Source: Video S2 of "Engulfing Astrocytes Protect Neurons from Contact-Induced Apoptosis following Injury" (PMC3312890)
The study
The authors use an in vitro model of brain injury. Neural stem cells from the cortex of E14 C57/BL6 mouse embryos are differentiated for about 8-11 days on coated glass into a mixed layer of neurons, astrocytes and oligodendrocytes. The layer is then cut with a scalpel, and the authors study how the different cell types and dead cells interact afterwards.

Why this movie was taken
It is the general view of an injured culture, to be compared with a film of an uncut culture. Time-lapse was started right after the cut. The image is greyscale transmitted light (it looks like phase contrast), with no fluorescent marker; the authors tell cell types apart by shape and behaviour: astrocytes flat, like a fried egg, and neurons with round cell bodies and distinct axons. One panel; dashed lines mark the scratch. Scale bar 20 µm. No clock is printed; the methods give 5 min between images for the films analysed, probably including this one (141 frames).

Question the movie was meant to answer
How do the cells on either side of a scratch behave over the hours after injury, and how do they move relative to the cut?

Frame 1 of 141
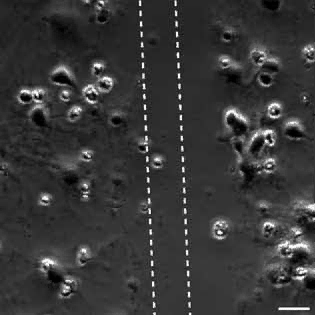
This culture is a simplified piece of injured cortex. Neural stem cells have become neurons, astrocytes and oligodendrocytes in a thin layer on glass, with no blood supply or recruited immune cells, so any response must come from the neural cells themselves. Astrocytes normally spread flat, support neurons and buffer ions and transmitter; neurons sit above or among them and extend axons. In other injury models, cut cells spill ATP and other contents, and nearby astrocytes become reactive, extending processes or migrating toward the lesion and sometimes engulfing debris. The film asks which cells here move, and whether they head into the cut. Durations here count 5 min per frame; another film of the same culture shows this recording at twice the frame rate, so the true step may be 10 min and all durations double.

Just after the scalpel passed, the layer is open: the marked strip, about 20 µm or two cell bodies wide, is smooth and nearly empty, holding one small rounded body, with others at its edge. The bare zone reaches beyond the line on one side, so cells were probably torn away there too. Compact, dark bodies with tapering ends are probably neurons. The many small, round, granular, refractile bodies are probably dead or dying cells, though loosely attached living cells look similar. Faint texture between them suggests thin astrocyte sheets, whose edges are hard to see. No cell visibly extends across the gap yet.

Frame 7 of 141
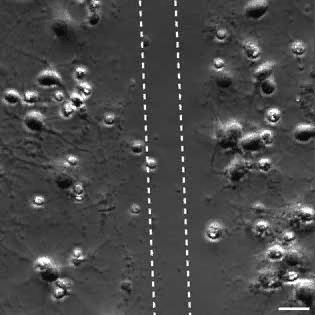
Cells beside the wound are already remodelling in the first half hour or so, but none has entered the cut. The whole field slides about 4 µm to one side, so the small body that now touches the dashed line has not migrated; only movement relative to neighbours counts.

Left of the cut, several granular bodies draw together, one widely spaced pair closing from roughly 30 to 19 µm. Lone bodies elsewhere keep their spacing, which argues against flowing medium. Probably a living cell is pulling them, perhaps a thin astrocyte underneath; a neuron-like cell's process also reaches this cluster. A second such cell shows a long, thin process slanting toward the wound, though sharper focus may exaggerate its growth.

On the right, one compact cell becomes ragged and sends protrusions toward the cut, first short and broad, later thin, while its cluster tightens. Such rapid shape change suggests actin-driven probing. A nearby rounded cell instead moves about 11 µm away from the wound relative to its surroundings, so there is no common direction yet.

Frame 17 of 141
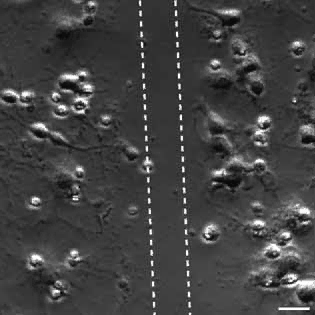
Around the cut, neuron-like cells now begin to move, and several move toward it. On the right, one travels about 17 µm wound-ward in roughly 50 minutes behind a new process whose tip stops just short of the line, and a group below it shifts about 6 µm the same way. A cell in the middle cluster sends a long process toward the cut, then withdraws it, so protrusions are probably sampling the surface by repeated extension and retraction. A bias toward the wound is emerging, though not everywhere: on the left, a cell instead advances 14 µm into the granular cluster.

Another left-hand cell elongates, and its process, with a swelling ahead of the soma, reaches the rounded body beside the cut. In migrating neurons such swellings precede nuclear movement; an already present neurite coming into focus could explain part of the lengthening.

Most isolated refractile bodies hardly move, arguing against flow, but two draw about 4 µm closer, probably through cell traction. The strip remains uncolonised.

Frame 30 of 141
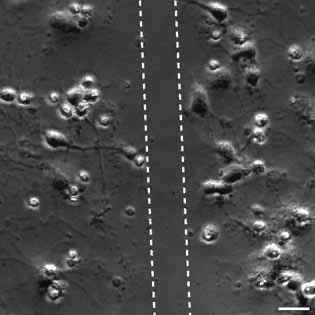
Neurons are now moving their cell bodies up the processes they had laid toward the wound. On the right, the leading cell first extends a long process to near the cut while its soma barely moves for about half an hour. The soma then travels roughly 14 µm in about 25 minutes, trailing a thin tail, and stalls as a broader cell just short of the line. This stop-and-go pattern resembles neuronal migration, where a process grips ahead and motors pull the nucleus after it. Another neuron advances about 8 µm along its wound-directed process.

On the left, the elongated cell's soma moves into its swelling, supporting the idea that the swelling preceded nuclear movement. The bright body at its process tip shifts about 6 µm away from the cut, against its neighbour, probably under traction.

Granular bodies elsewhere on the left pack tighter around darker cells; whether these engulf them is unclear. The strip stays uncolonised.

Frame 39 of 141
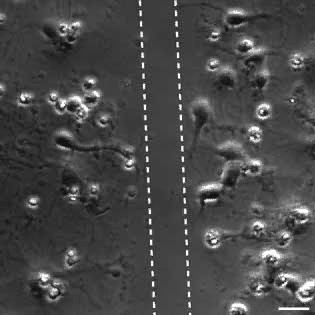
The neurons nearest the cut are repolarising instead of crossing it, which weakens the earlier impression of a steady bias toward the wound. The leading right-hand cell withdraws its trailing tail, then extends a new process roughly 25 µm long beside the wound edge, and its soma shifts about 7 µm the same way. A neighbour below it shortens and sends a process in a similar direction. Another neuron, whose process still points at the cut, retreats about 12 µm, mostly in the last 15 minutes, and leads with a new process facing away. Scraped glass may offer poor adhesion, or contact or chemical cues may turn them; the film cannot separate these.

On the left, the elongated neuron's soma advances about 6 µm while the rounded body at its process tip moves about 7 µm away from the wound. Their approach, with isolated bodies nearby stationary, supports cell-generated traction. Other small bodies shift 10–12 µm without an obvious carrier, perhaps pulled by thin processes. No cell body has colonised the strip.

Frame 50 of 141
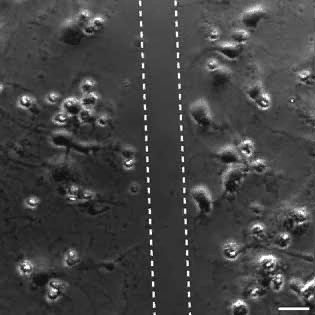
The living cells are now moving the granular bodies around more clearly. On the far left, a dark, flattish cell, possibly an astrocyte, travels about 14 µm wound-ward with its attached bodies, which suggests adhesion; internalisation cannot be seen. On the lower right, a body attached to a long process shifts about 8 µm toward the cut, pauses, then moves back roughly 20 µm in the last 20 minutes, as expected if the process relaxes and then contracts. Two other bodies end up against neuron-like cells.

Neurons still choose different directions. The lead right-hand neuron abandons its edge-parallel process within about 20 minutes and sends one away from the wound. Another neuron advances about 16 µm wound-ward behind a thin, curved process, while the earlier retreating one moves about 12 µm farther off. The elongated left neuron thickens the near part of its process and grows a short side branch. A thinner, fainter stretch still seems to run on to the body beside the cut, so that link probably persists although the pulling has stopped. A thin neurite on the lower left extends nearly to the edge, but the strip remains uncolonised.

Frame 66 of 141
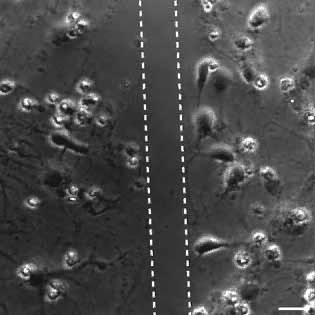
The wound edge is acting as a track or a turning point for the neurons, as they travel quickly beside it but do not enter. The lower right-hand neuron first grows a thin process along the edge for about 25 minutes while its soma hardly advances, then carries the soma about 30 µm along that path in roughly 15 minutes. It then pauses, withdraws this leading process and grows another away from the wound, toward a granular body. Farther up, another neuron approaches the cut, backs off, then returns to the edge and turns parallel to it. Poor grip on scraped glass could explain this, as could repulsive or contact cues.

Another neuron leaves its granular partner, travels about 35 µm in 15 minutes to a second body, and is back against the first about 15 minutes later, so contact is reversible. The lower-right bodies shift 25–30 µm as a group, probably carried by an underlying cell.

On the left, the thin stretch linking the elongated neuron to the body beside the cut disappears in the last 5–10 minutes as the thick process shortens. The body then moves slightly wound-ward, consistent with released tension, so that link was temporary. The strip remains uncolonised.

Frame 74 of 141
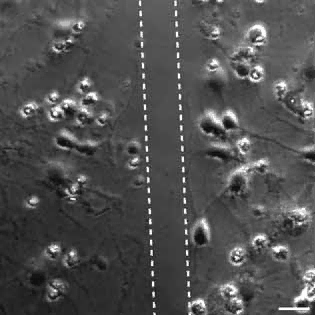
The neurons keep letting go of one contact and making another, staying along the wound edge without crossing it. The upper right-hand neuron leaves its granular body, which stays put, and travels about 35 µm along the edge and slightly away from it. Its soma makes most of this trip in 10–15 minutes, then stops against a second neuron. A thin process then spans about 45 µm from this pair to a cell arriving from outside the field; which cell made it is unclear. The lower neuron withdraws its process toward the granular bodies, rounds briefly, then repolarises along the edge toward its neighbours, consistent with contact guidance.

On the left, the elongated neuron forms a narrow-necked second swelling about 8 µm wound-ward, possibly preparing for another somal advance. The lower neurite that nearly reached the edge largely disappears, probably retracted, though focus could contribute.

Granular bodies also separate: one left-hand cluster splits, while a lower body moves about 21 µm toward another, probably carried by processes. The strip remains uncolonised.

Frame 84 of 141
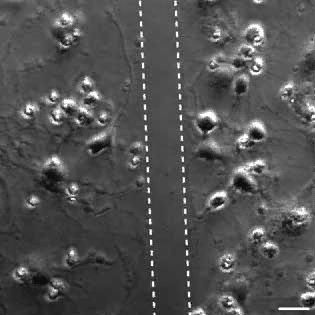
The neurons are completing somal advances along processes already laid down, which settles whose long process joined the upper right-hand pair: it belongs to the incoming neuron. That process shortens as the soma covers about 30 µm wound-ward in 25 minutes, then the cell stops against a granular body that hardly moves. On the left, the elongated neuron's soma merges into its second swelling within 10–15 minutes, as expected if the swelling prepares for nuclear movement. A thin neurite, probably this cell's, now runs about 80 µm beside the wound edge.

Neurons still separate after contact. One of the right-hand pair breaks away, moving about 20 µm along the wound in 15 minutes. The lower neuron follows its process away from the edge to a body-bearing cell, then points a new process back.

On the lower left, a granular body shifts about 27 µm in 15 minutes, ending against a dark cell with radiating processes, which probably hauled it. The strip remains uncolonised.

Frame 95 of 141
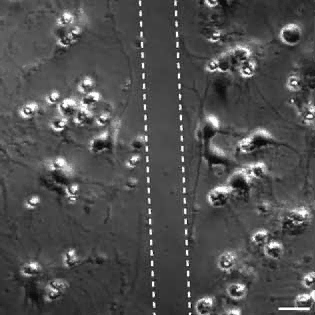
The right-hand neurons are regrouping beside the wound. The upper neuron, probably the one that broke away earlier, moves about 14 µm into a set of granular bodies within roughly 20 minutes. It then stretches toward the body nearest the cut, and the group tightens. This implies adhesion and traction; engulfment cannot be resolved.

Below it, the edge neuron extends a broad process to the wound boundary for about 25 minutes but moves its soma little, then withdraws it and joins the neuron beneath through a thick process. A thin neurite, of uncertain origin, now follows the edge for about 100 µm, supporting the idea of the boundary as a guide. The lower neuron also loses its wound-directed process and rounds against its partner.

A rounded upper cell jumps about 18 µm away from the wound in the last 10 minutes, perhaps after losing adhesion or being pulled. The elongated left neuron compacts but barely advances. The strip remains uncolonised.

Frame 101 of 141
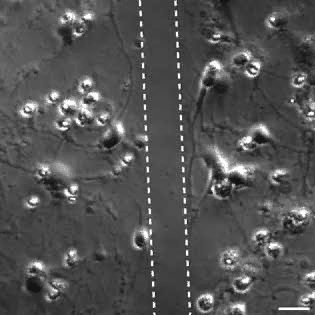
The wound edge is also guiding a neuron on the left. A thin process already lies along the edge before its neuron-like soma enters from beyond the field, then the soma advances about 40 µm alongside the cut in roughly 10 minutes. It covers another 9 µm or so, backs up by about 7 µm, and still does not cross. The process tip stays nearly fixed while the soma catches up, consistent with somal advance along an anchored process.

On the right, the upper neuron separates from two granular bodies, which stay behind. It points a thickening process along the edge, so the long neurite of uncertain origin is probably its own. The paired neurons compact, move about 20 µm along the wound, and join the body-bearing cell below.

Left of the cut, a process from the dark flattish cell reaches the edge-side bodies, and one shifts about 12 µm away from the wound, probably by traction. The elongated neuron advances about 9 µm wound-ward. The strip remains uncolonised.

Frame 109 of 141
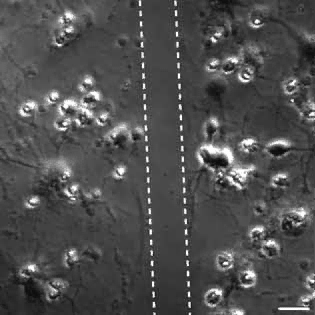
The neurons are using the wound edge as a two-way path, with no commitment to one direction. The left-hand neuron reverses, runs at least 36 µm back along the edge within about 15 minutes and leaves the field, while a thin process, perhaps its own, remains there.

On the right, the upper "neuron" now looks like two overlapping neurons: two somata separate along the same edge-side process. The leader advances about 23 µm in 25 minutes, then probably jumps another 13–18 µm to join the lower group, with the second following. Shared adhesive tracks or neurites could guide both. Nearby, a neuron leaves its granular body behind and moves about 14 µm away from the wound along its process.

On the left, one edge-side body moves about 20 µm toward the flattish dark cell as the process linking them disappears, supporting hauling by retraction. The elongated neuron is probably degenerating. Its long neurite first thickens into a spindle, then within about 5 minutes is replaced by a dark round bead and a row of small dots along its former line, while the soma stops advancing and roughens. Simple retraction would not leave such a row. The soma lies close to granular bodies, but the film does not show what triggers this. The strip remains uncolonised.

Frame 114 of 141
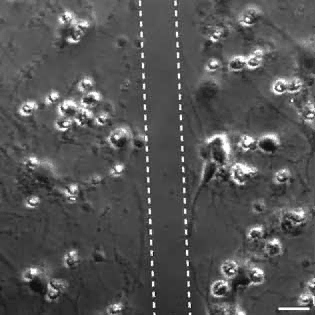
The right-hand neurons meet, mix and part again, with the wound edge still guiding the way out. The trailing neuron closes its gap with the lower group within 5–10 minutes. An elongated soma then emerges on the wound side, about 10 µm farther along the edge, with a tapering process ahead of it. It is following a process that already lay there, probably as an anchored track, though overlap hides which neuron it is.

The neuron that had moved away from its granular body comes back about 6 µm, loses its outward process and rounds against the nearly stationary body, so retreat too is reversible.

Granular bodies still travel between cells. One on the upper right leaves its cluster and shifts about 22 µm in 15 minutes, later touching another body. On the left, a body moves about 20 µm away from the wound as the dark flattish cell shifts the same way and its long outward process disappears, consistent with traction.

The left neuron that lost its neurite stays in place and regrows nothing. By the last frame it has rounded up around a bright granule, which strengthens the case that it is dying. The strip remains uncolonised.

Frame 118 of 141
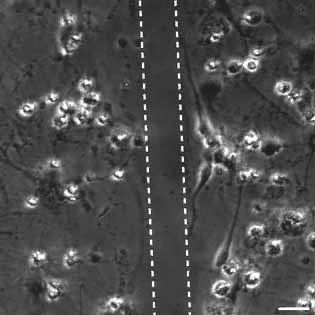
The right-hand neurons are pulling the edge traffic in opposite directions, so the wound boundary guides the axis of movement without setting its sense. One neuron in the edge group narrows within about 10 minutes and sends a process back up the edge, following a faint strand already present. The process now spans roughly 50 µm, with the soma stretching into its base. The elongated soma that seemed to be leaving the other way barely advances, and the far part of its track fades.

Another neuron enters the view from the lower edge and travels about 27 µm in 10 minutes, roughly parallel to the wound. Its process tip advances with the soma, unlike the earlier anchored processes, and reaches the bodies by the group. It passes other granular bodies without carrying them, so contact alone is not enough for transport.

On the left, the neuron that lost its neurite becomes a pale, rounded shell around a few bright granules, as expected of a dying cell whose contents condense while its membrane loosens. The dark flattish cell shows an outward process again while a nearby body shifts about 14 µm wound-ward, so that process is unlikely to be pulling it. The strip remains uncolonised.

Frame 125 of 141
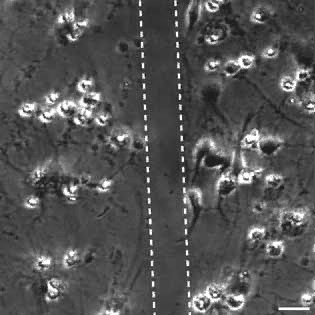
The right-hand edge group disperses in opposite directions, which strengthens the idea that the boundary guides movement without setting its direction. Two somata separate along the upward process, so the single narrowing neuron of the last note was probably two overlapping cells. The leader travels roughly 75 µm along the edge in 35 minutes, fastest in the middle, at about 30 µm in 10 minutes. Its follower lags, loses its forward polarity and turns a process back the other way.

The elongated neuron pointing that other way resumes its advance, by about 16 µm. In the last frame its fine tip crosses the line by about 6 µm, a brief probe of the scraped surface. The neuron from the lower edge travels about 50 µm into the group, and a process, probably its own, extends beyond the granular bodies, which stay behind.

Elsewhere, three lower-right bodies shift wound-ward beside a dark cell, and a left-hand body moves about 10 µm toward the flattish cell, probably by traction. No cell body has entered the strip.

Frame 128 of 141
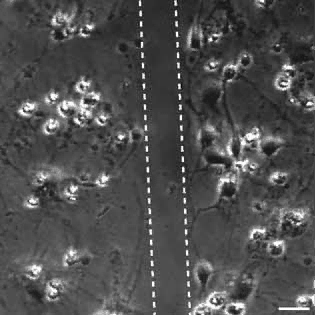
The elongated edge neuron makes its fastest clear run, but along the cut, so its fine tip just inside the line did not lead to entry. The tip disappears as the soma travels about 47 µm in 15 minutes, with most of the distance covered in the first 10, then slows beside granular bodies. The upper edge neuron, probably the earlier leader, backs up about 13 µm, while its follower loses its downward process and rounds up. Each cell keeps choosing its own direction along the shared boundary.

Farther from the cut, the neuron that came from the lower edge probably loses its first outward process, then shows a new one about 45 µm long within 10 minutes. It reaches a granular body, which shifts about 4 µm toward the soma, perhaps under light traction. The process may be following an older strand.

On the left, the dying neuron's pale shell fades, leaving a small granular remnant. Below it, a body moves about 8 µm, ending nearer a dark, flat cell that may be pulling it. No cell body enters the strip.

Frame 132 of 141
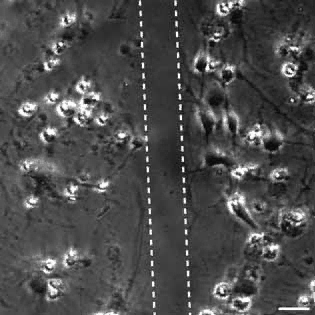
The neurons are now redistributing away from the right-hand group, and the one that moves farthest from the cut repolarises before it goes. It drops its wound-directed process while growing another the opposite way over about 10 minutes. The soma barely moves, then advances about 10 µm in the next 5 minutes, its new tip reaching granular bodies. Process choice therefore precedes somal movement.

The neuron with the long new process follows it about 13 µm while the granular body at its far end stays nearly fixed. That body seems to mark an anchored track, instead of being hauled in as the last note suggested. The upper edge neuron drops another 16 µm along the wound, trailing no cargo, and stops against a body. The fast lower neuron reaches the field's lower edge and is lost.

Bodies still move: one on the right shifts roughly 26 µm outward, and an upper-left cluster strings out into a line, probably drawn along a thin process. No cell body enters the strip.

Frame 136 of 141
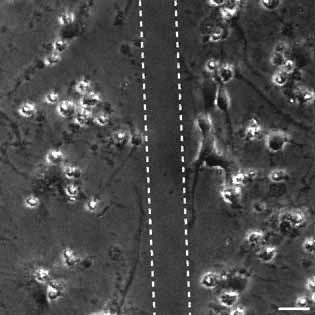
The right-hand neurons pass one another in opposite directions beside the wound, so the edge remains a two-way path late in the film. The upper edge neuron leaves its stationary granular body and travels about 38 µm along the cut in 20 minutes. The soma below it advances about 18 µm against the next neuron, and a thick process, of uncertain ownership, now runs about 37 µm along the boundary. Meanwhile a neighbour moves about 15 µm the other way, trailing its thin process.

Reversals continue. A lower neuron first withdraws its tapered process, then its soma backs up about 13 µm in 10 minutes toward the group. The outward-polarised neuron rounds up and its process fades, so that polarity did not become sustained migration.

On the left, the dark flattish cell gathers bodies from two sides. A dark stalk reaches from its direction toward a body at the rim of the packed group. Within 5 minutes the stalk is gone and the body has moved about 13 µm to the flattish cell's margin, the clearest sign yet of hauling. A second body moves about 10 µm toward the same cell as its linking process disappears, then drifts aside. Traction is likely, but uptake cannot be seen. No cell body enters the strip.

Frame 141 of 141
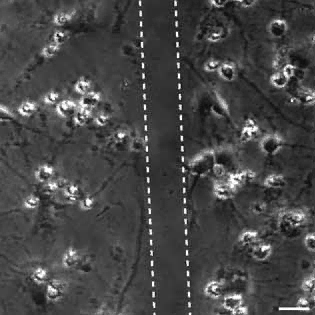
The wound edge still holds the neurons alongside it as the film ends. The upper soma of the right-hand group slides about 23 µm along the cut into its thick neck, mostly within 15–20 minutes. It ends with two somata side by side, the nearer one spread up to the line but not over it, while the far part of the boundary process fades, probably through retraction.

Above them, the two neurons leave their stationary granular bodies and advance about 6–8 µm. One process now slants away from the wound toward another body. The outward-polarised neuron shows a clear outward process again with little somal movement, so its earlier fading was not a lasting loss of polarity.

On the left, a neuron-like cell enters from outside the field and stops by a granular body. Another body shifts about 12 µm, and its neighbours tighten around the dark flattish cell, probably by traction.

After roughly 11.7 hours at 5 min per frame, or twice that if the step is 10 min, no cell body has colonised the strip: motility is high, but closure is absent. Poor adhesion and repulsive cues remain unseparated.

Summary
In this stripped-down injured cortex, living neural cells respond to the cut by moving and rearranging debris, but they do not rebuild the layer. In the first half hour, cells beside the cut extend probing protrusions and bodies draw together. By frames 17–30, several right-hand neurons move toward the wound, laying down a process first and pulling the soma after it in bursts. From about frame 35 they stop near the edge, withdraw processes and repolarise. From about frame 57 to the end they travel along the edge in both directions, meeting, parting and reversing, with the clearest run about 47 µm in three frames (125–128). Meanwhile dark, flat cells, probably astrocytes, and thin processes shift the granular, probably dead bodies. Near frame 107 one left-hand neuron loses its neurite and then probably dies. The field slides about 8 µm early on, so the fixed lines fit the scratch better later. At the last frame the strip still holds no cell body. Durations assume 5 min per frame (11.7 h in all). Another film of the same culture, overlapping this field, has twice as many frames over the same events; if that one is at 5 min, this one is at 10 min and every duration doubles.

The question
The movie answers partly. Neurons first show a mixed bias toward the cut (frames 17–30), then turn at the edge and run along it (frames 57–74, 101, 125–128, 136–141). Within 25 µm of the right edge, estimated motion along the cut relative to motion across it rises from near parity (ratio 1.1, frames 13–50) to about 3.3 (frames 95–140). It stays near 1.2 farther away, and the film of an uncut culture shows no such axis (about 1.1). The estimate misses the fastest runs and covers one field. None enters, although a fine tip crosses the line by about 6 µm at frame 125. One left-hand neuron makes the same kind of run (frames 97–104). Astrocyte sheets are hard to see, but in the overlapping film the authors label a similar flat cell by the cut an astrocyte that draws corpses in. The uncut film also shows moving neurons; its frame interval and density differ or are unknown, so how much motility the injury adds cannot be read from these two films.

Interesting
1. The boundary may guide neurons along an axis without setting direction. Thin processes lie along both edges, so adhesion, matrix or old neurites could form the track. The edge-parallel movement is clear; its cause is not, and a barrier alone could favour it. Comparing scratched bare glass, scratches recoated with laminin and uncut layers, with many tracked cells, would test this.

2. Granular bodies are probably hauled selectively. Some move as a linking process disappears, most clearly at frames 131–133, when a body leaves the packed left group for the dark flattish cell. Others stay put when neurons leave them. Traction is likely; engulfment is unresolved. Astrocyte and membrane reporters with a death dye and a pH-sensitive debris label, with myosin II inhibition, could separate hauling from uptake.

3. The elongated left neuron probably dies beside the wound. Its neurite thickens (frames 103–106) and is replaced by a row of beads (107). The soma then rounds around a bright granule (114), becomes a pale shell (115–126) and shrinks to a granular remnant. It lay close to granular bodies beforehand. The authors' captions to two other films describe healthy neurons dying after contact with dead cells, so contact is a candidate trigger, as is delayed injury; this film separates neither. Live caspase and membrane-permeability dyes, scored by contact history and distance from the cut, would test it.

